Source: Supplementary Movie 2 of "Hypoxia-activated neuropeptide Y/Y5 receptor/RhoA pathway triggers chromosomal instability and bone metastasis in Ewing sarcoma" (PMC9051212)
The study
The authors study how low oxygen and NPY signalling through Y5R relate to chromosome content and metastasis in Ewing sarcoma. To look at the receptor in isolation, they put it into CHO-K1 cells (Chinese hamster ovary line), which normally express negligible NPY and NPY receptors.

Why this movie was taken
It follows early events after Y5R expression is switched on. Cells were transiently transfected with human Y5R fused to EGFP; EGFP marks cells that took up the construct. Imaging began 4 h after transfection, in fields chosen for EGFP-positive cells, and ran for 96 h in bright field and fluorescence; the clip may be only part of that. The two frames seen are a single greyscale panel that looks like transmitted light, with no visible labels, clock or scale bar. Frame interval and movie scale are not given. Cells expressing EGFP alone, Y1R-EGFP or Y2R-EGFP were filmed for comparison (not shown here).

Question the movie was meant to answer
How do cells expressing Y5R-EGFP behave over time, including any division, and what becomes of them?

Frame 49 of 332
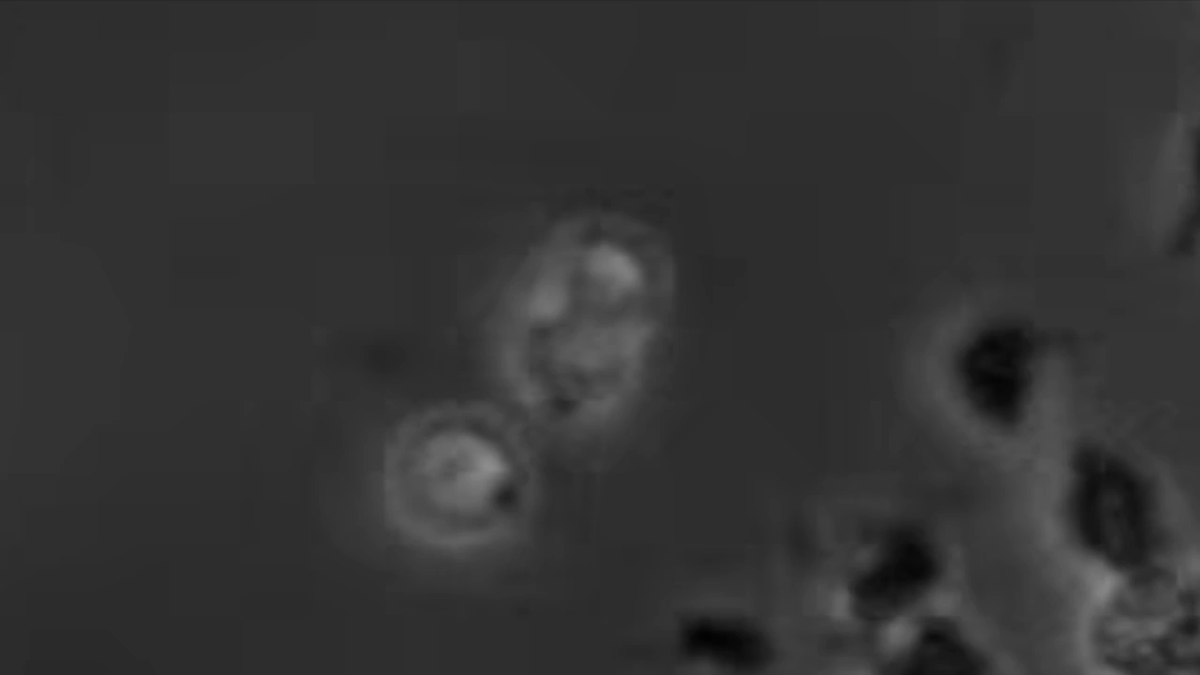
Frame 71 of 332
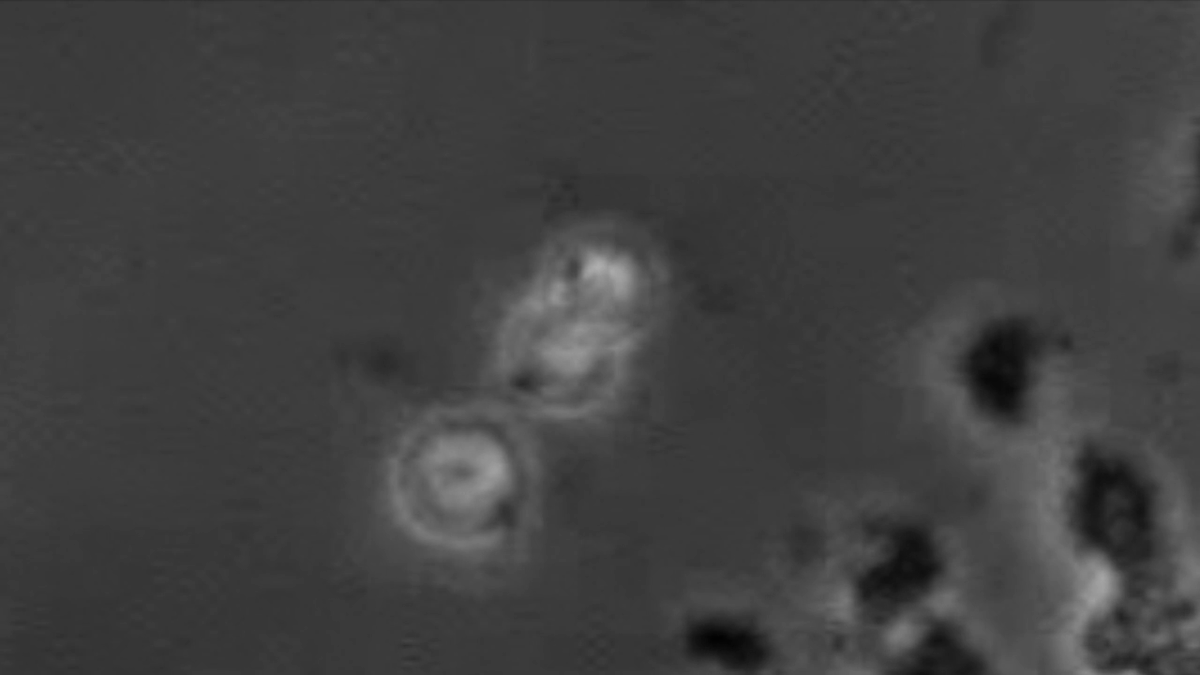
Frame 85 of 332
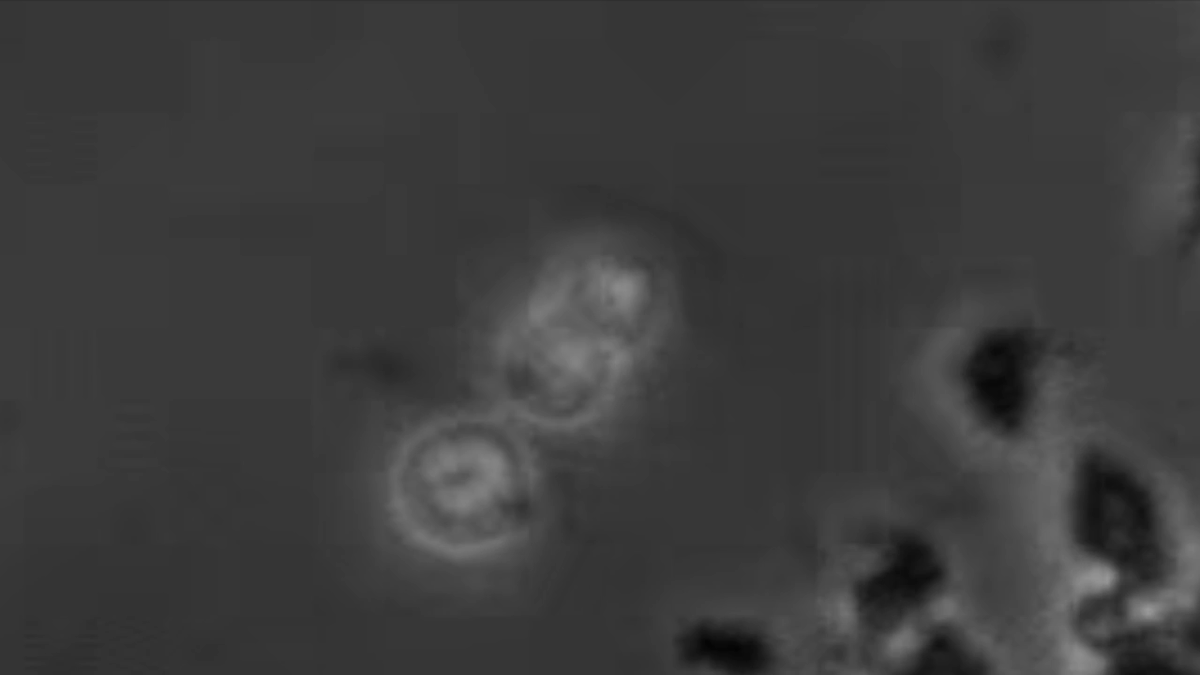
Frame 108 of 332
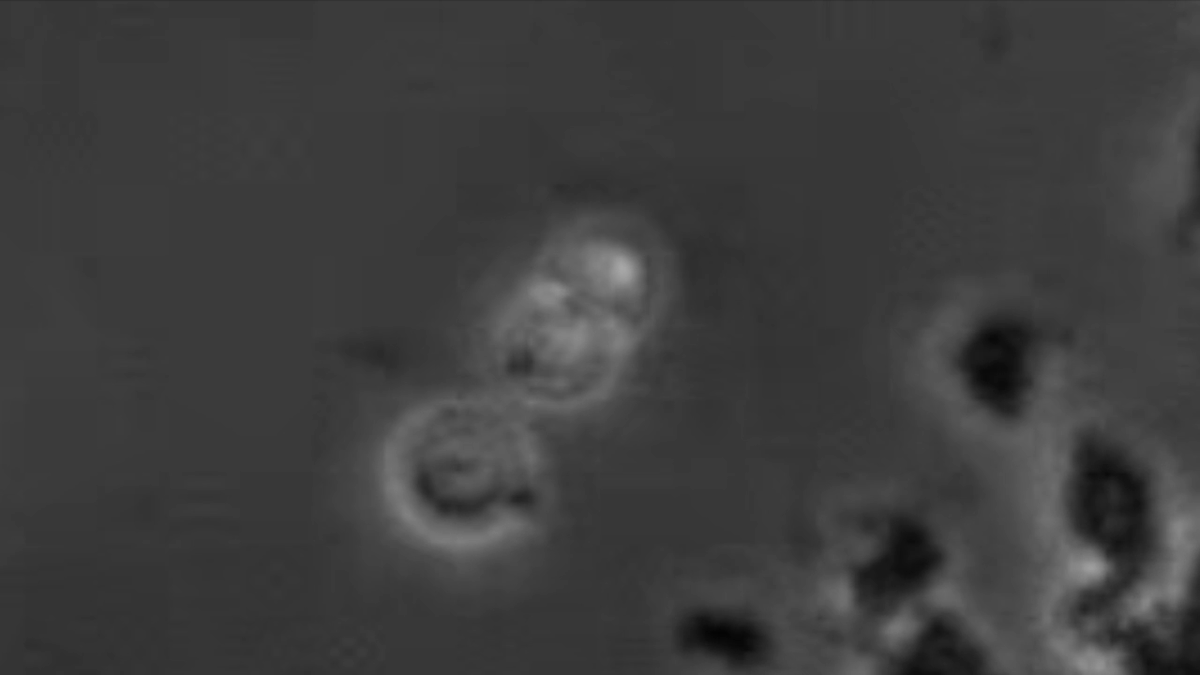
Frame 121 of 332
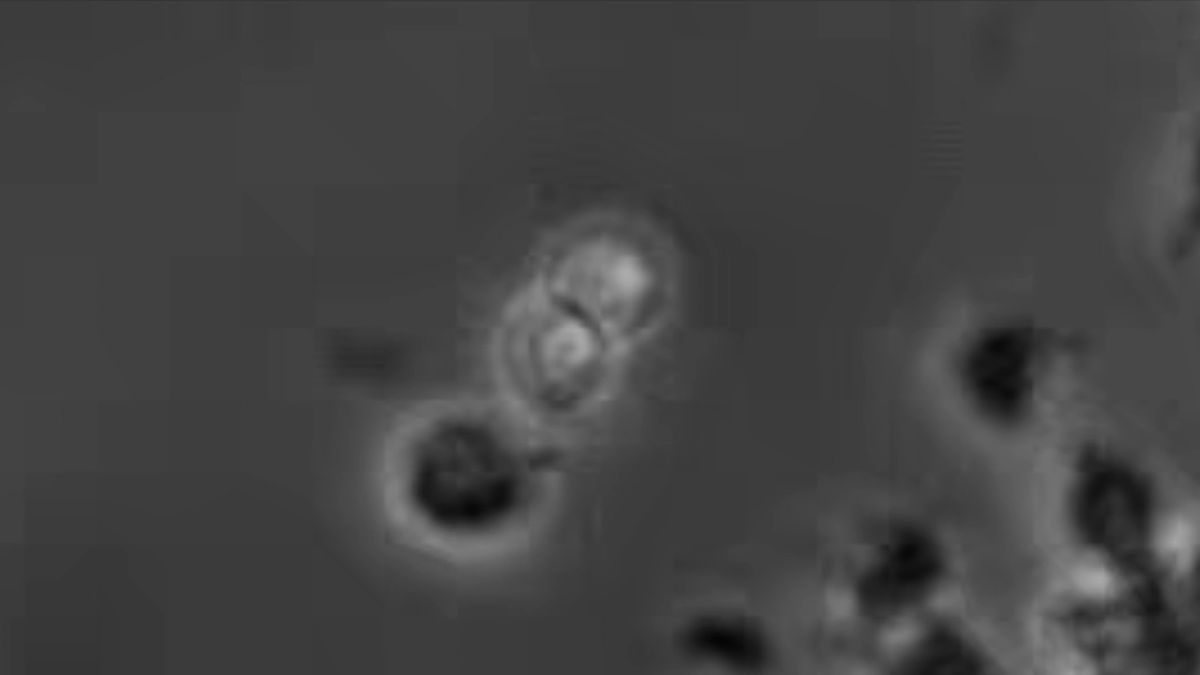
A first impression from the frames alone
Two compartments stay joined for almost the whole clip without parting, respreading or clearly regressing. Seen: two compartments are recognisable from frame 37, a dark boundary is clear from about 121, and frame 331 still shows two joined lobes. Neither lobe flattens. Established: CHO-K1 daughters normally respread soon after division, and abscission is helped by traction on a substrate. Inference: if this was a division, it looks more like stalled abscission with lost adhesion than the furrow regression that makes one binucleate cell. That would be a different route from direct tetraploidisation, or an intermediate before it.

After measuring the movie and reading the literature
Cell pair stays joined, as the paper reports
One pair of rounded hamster cells carrying the Y5 receptor stays stuck together through most of the clip without flattening, and the source paper already shows this very pair as a late division block, although its "fusion" and "second division" labels might instead be the pair rolling over and a change of focus.

What cannot be tested comes first. This is one doublet in transmitted light, with no midbody, DNA or cytoplasmic-continuity signal, so stalled abscission and lost adhesion are both inferences. The only other Y5R movie shows a doublet in 1 of 13 images and does not repeat the lasting state.

The core observation holds. The clip is 28 distinct images. In about 11-13 of them, f109-121 to f229-253, two rounded lobes of 94-109 px lie together with a dark boundary; in none of the 28 does either lobe spread or leave. The proposed start at f37 is insecure: until about f97 the outline is large and ragged.

"Without clearly regressing" does not hold as written. In f265-313 the clean boundary goes and the body shortens. Fusion could do this, and so could the pair turning end-on. In all five images the short axis stays at one lobe's width, 102-114 px; a symmetric fused body of conserved volume should be nearer 127 px wide. Two lobes can be made out in a new orientation at f301, and f313 resembles f277 again. Unmeasured height or shrinkage could rescue fusion. The last image, with two small bright lobes, was taken at another focus: fixed debris and the neighbour sharpen about 1.5- to 2.3-fold at the same step.

The source paper reports this event and this cell. Fig. 5d labels it initial cell, block in late cytokinesis at 7 h, fusion at 12 h, second cytokinesis at 16 h and death at 19 h. The text describes 10-20 h of failed detachment against 3-4 h for controls, and Figs 6 and 10 build the abscission-failure model. Stalled abscission is thus the authors' conclusion, not an alternative to it. In the Y1R control movie the one clearly dividing cell respreads.

The adhesion idea is known in other cells: detached fibroblasts stay bi-lobular for 25 h with septin holding off regression, and most separate by traction when replated (PMC6702736; also). Here adhesion loss could be cause, consequence or simple dying; the neighbour is rounded and changes contrast too.

I commit to a late-cytokinesis block in this cell at about 55%, with dying, poorly attached cells the main rival at 30%. For the late images I favour tumbling over fusion, about 70:30. What remains beyond the paper is doubt about two panel labels for one cell. A z-stack, membrane marker or photobleaching of one lobe would settle it.

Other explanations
1. Fusion or regression, then second cytokinesis (the authors' labels). This is a sub-question of the late images, about 30%. For: boundary loss and shortening at f265-313; movie 3 goes from doublet to one round body. Against: lobe-wide short axis in 5 of 5, return of lobes at f301, evidence for redivision is one refocused image; 4 h is short for a CHO cycle (established knowledge).
2. Dying, poorly attached cells that stay rounded and stuck, with abscission secondary or already complete: about 30%. For: no spreading, the neighbour is also rounded and turns from bright to dark at f97-133, death at 19 h in Fig. 5d. Against: Fig. 6c shows RhoA-GTP in the furrow of other Y5R cells. Not excluded here.
3. Two cells meeting, or a doublet already present end-on in f1-13 that tips over at f25: about 10%. For: outline grows from about 12,000 to 18,000-25,000 px between f13 and f37 with no visible furrow stage. Against: a single cell at 0 h in Fig. 5d.
4. Display artefact or other: about 5%. Held images inflate the apparent length and refocus makes f325 look different, but neither makes the f121-253 doublet.

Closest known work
PMC9051212 (source; passages, Figs 5, 6, 10 opened): same cell and same stalled-late-cytokinesis reading; differs in labelling the late images fusion and second cytokinesis. Left as new: only doubt about those two labels.
PMC6702736 (passages opened), nearest for the mechanism: detached BJ fibroblasts stay bi-lobular for 25 h, bridge septin suppresses regression, most divide by cytofission on replating, a few become binucleate. Same as the first reader's adhesion idea and rescue test; differs in cell type, enforced suspension and no Y5R.
PMC5823655 (passages opened): suspended mitotic fibroblasts lose the midbody and later separate by tension on fibronectin.
PMC5058720 (passages opened): no suspended cell finished in 2-3 h, about 90% of adherent did; ESCRT recruitment needs adhesion.
PMC3741384 (abstract only): bi- and multilobular cells in suspension.
PMC7928066 (abstract only): NPY/Y5R activates RhoA in neuroblastoma motility.

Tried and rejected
Area segmentation and outer-halo ellipses were contaminated by halo and the lower cell; kept only for gross trends, replaced by edge fits. The boundary-dip measure missed visible boundaries, so its nulls were not used. Lower-cell ring radius was unstable and dropped. In a check the f217 fits (94 px) follow a different ring from the other lobes and are less reliable. Timing in movies 1 and 3 is not measurable without a clock.

